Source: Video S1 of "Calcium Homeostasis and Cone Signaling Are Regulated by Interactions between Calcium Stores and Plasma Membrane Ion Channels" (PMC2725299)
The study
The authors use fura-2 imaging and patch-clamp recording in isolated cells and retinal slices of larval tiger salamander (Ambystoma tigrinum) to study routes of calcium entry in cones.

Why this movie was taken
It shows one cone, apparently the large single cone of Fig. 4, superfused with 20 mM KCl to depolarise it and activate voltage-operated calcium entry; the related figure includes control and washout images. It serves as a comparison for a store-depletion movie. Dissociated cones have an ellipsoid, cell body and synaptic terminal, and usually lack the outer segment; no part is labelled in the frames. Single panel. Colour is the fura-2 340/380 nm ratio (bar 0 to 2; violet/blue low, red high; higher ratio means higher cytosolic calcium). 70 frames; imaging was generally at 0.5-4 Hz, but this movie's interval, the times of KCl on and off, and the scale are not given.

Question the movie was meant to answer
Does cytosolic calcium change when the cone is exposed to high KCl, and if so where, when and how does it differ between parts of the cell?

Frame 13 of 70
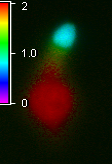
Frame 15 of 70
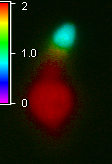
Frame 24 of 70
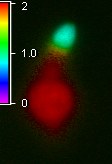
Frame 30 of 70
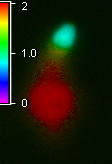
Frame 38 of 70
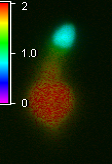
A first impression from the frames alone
A steep calcium step stands at the ellipsoid border throughout the load. Seen: the cell body and most of the neck sit at or near the display limit and the last band of neck holds about 1.55-1.7, yet the adjoining ellipsoid never passes about 0.9. The step neither collapses nor spreads over more than 20 frames, although no membrane is visible across the cell here. Established: free calcium diffuses through continuous cytoplasm, while mitochondria, pumps and buffers can oppose it. Inference: the ellipsoid entrance may act as a calcium sink that keeps inner-segment and synaptic calcium apart. The companion-movie comparison in the summary, where the ellipsoid ratio rises much further, argues against a wholly unresponsive dye. Compartmentalised dye, blur from the dye-rich ellipsoid and few local channels remain alternatives.

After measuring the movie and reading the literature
Cone ellipsoid stays low during a calcium load
When high potassium floods a salamander cone with calcium, the mitochondria-packed end of the cell shows a much lower dye ratio than the rest for about a minute; the authors already reported this, and the movie cannot separate a true calcium sink from dye trapped in organelles.

No test here can decide the cause: the movie has no mitochondrial block, no cytosol-restricted dye, and no separate wavelengths. What follows is one cone, one potassium load, and one companion movie.

A cone stripped of its outer segment keeps its mitochondria packed in the ellipsoid at one end and its synapse at the other. When potassium depolarises it, calcium fills the synaptic end, the cell body and the neck, while the ellipsoid lags far behind. The first reader saw a steep standing step at the ellipsoid border and proposed a calcium sink.

The contrast is real. In 23 of 23 load frames the neck exceeds the ellipsoid by at least 1.0 ratio unit, against at most 0.53 well outside the load. Video S2 shows the same border in 100 of 100 frames, very small (0.07-0.10) when calcium is low everywhere.

Three parts of the description need correcting. The step is also present at rest and after washout, and is enlarged by the load. It is not fixed: the ellipsoid climbs by about 0.25 and the border band recedes in frames 29-36. And the 1.55-1.7 band is partly glow from the bright ellipsoid; removing a mirrored halo leaves the neck high to near the edge. Blur softens the step and does not create it.

Is it a sink? Undecided. The ellipsoid ratio is about 0.06 higher during the fall than the rise at the same neck ratio, which first suggested a slow pool. A drift control took most of that away: drift with a curved dependence fits almost as well as drift with a lag (residual 0.012 and 0.011). The interior is flat, with no front from base to tip, as trapped dye would give. The ellipsoid is also much brighter than the body, and brightness is rescaled every frame. The paper's manganese test found over 95% of dye cytosolic, but not for the ellipsoid separately. Inference: a truly low cytosol is about even odds, trapped dye about 40%.

The finding is already in print. The source text on Figure 4 says ellipsoid calcium 'remained low, possibly due to mitochondrial uptake', and Figures 1 and 2 plot the ellipsoid separately. The nearest other paper opened, PMC7206026, cites a mitochondrial barrier between calcium pools in zebrafish cones. What remains new is a profile along the axis, a persistence of about 66 s (inferred from figure times), and the blur correction: small additions from one cell.

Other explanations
1. Organelle-held or incompletely hydrolysed dye lowers the ellipsoid ratio while its cytosol follows the neck: about 40% as main cause. For: bright ellipsoid, uniform interior, low resting ratio, ellipsoid and border t50 within about one frame. Against: rise/fall mismatch (0.06-0.07) is not expected from an inert pool, but slow drift plus a curved dependence explains most of it (residual 0.012 vs 0.011 with lag), so this is weak evidence; S2 ellipsoid reaches 1.17; Mn2+/ionomycin test. Mitochondrial dye that senses matrix calcium escapes even these objections.
2. Blur or background alone creates the step: about 5%. It softens it: halo is half the light 15-16 px out, 10% at 20 px.
3. Few channels with ordinary pumps and no special mitochondrial role: within the favoured 50%, not separable. S2 and Fig. 2C show that the ellipsoid can be loaded.
4. Display clipping: rejected as cause; it hides the true height, but ellipsoid and band are unclipped.
5. Diffusion barrier without sink, or other: about 5%; a slow front from base to tip was not seen, though 3 s frames could miss a fast one.

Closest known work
PMC2725299 (source, opened): same cell, same low ellipsoid, same suggested mitochondrial cause. Left as new: only the axial profile, the persistence over 23 frames and the optical correction.
PMC7206026 (opened): zebrafish cones; cites Giarmarco et al. 2017 for mitochondria as a barrier between outer-segment calcium and the rest of the cell, and shows MCU overexpression speeds cell-body clearance. Same idea with genetic sensors; differs in species and in the cone here lacking its outer segment.
Giarmarco 2017: not available under the id tried, known only as cited.
PMC7525533 (opened): mcu-/- zebrafish cones, slower cell-body clearance; outer-segment and synaptic pools treated as distinct.
PMC4600400 (opened): salamander terminals, calcium spreads through the terminal under weak buffering; no ellipsoid border in passages read.
PMC2774461 (opened): mouse mitochondria/ER localisation; no such border in passages read.
Krizaj & Copenhagen 1998 (compartmentalised extrusion): seen only as a reference.

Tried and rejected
Rise/fall difference as proof of a slow ellipsoid pool: first read as strong, withdrawn after a drift control. Two-pool dye conservation test with brightness as 340, 380 or sum: CV 0.053-0.107 against 0.105 raw, not constant, and unreliable under autoscaling. Diffusion front inside the ellipsoid: not found, uninformative below about one frame; the ROI traces do show the terminal ahead of the body at frames 6 and 9 (1.18 vs 1.02, 1.54 vs 1.39), so spatial order is detectable when present.

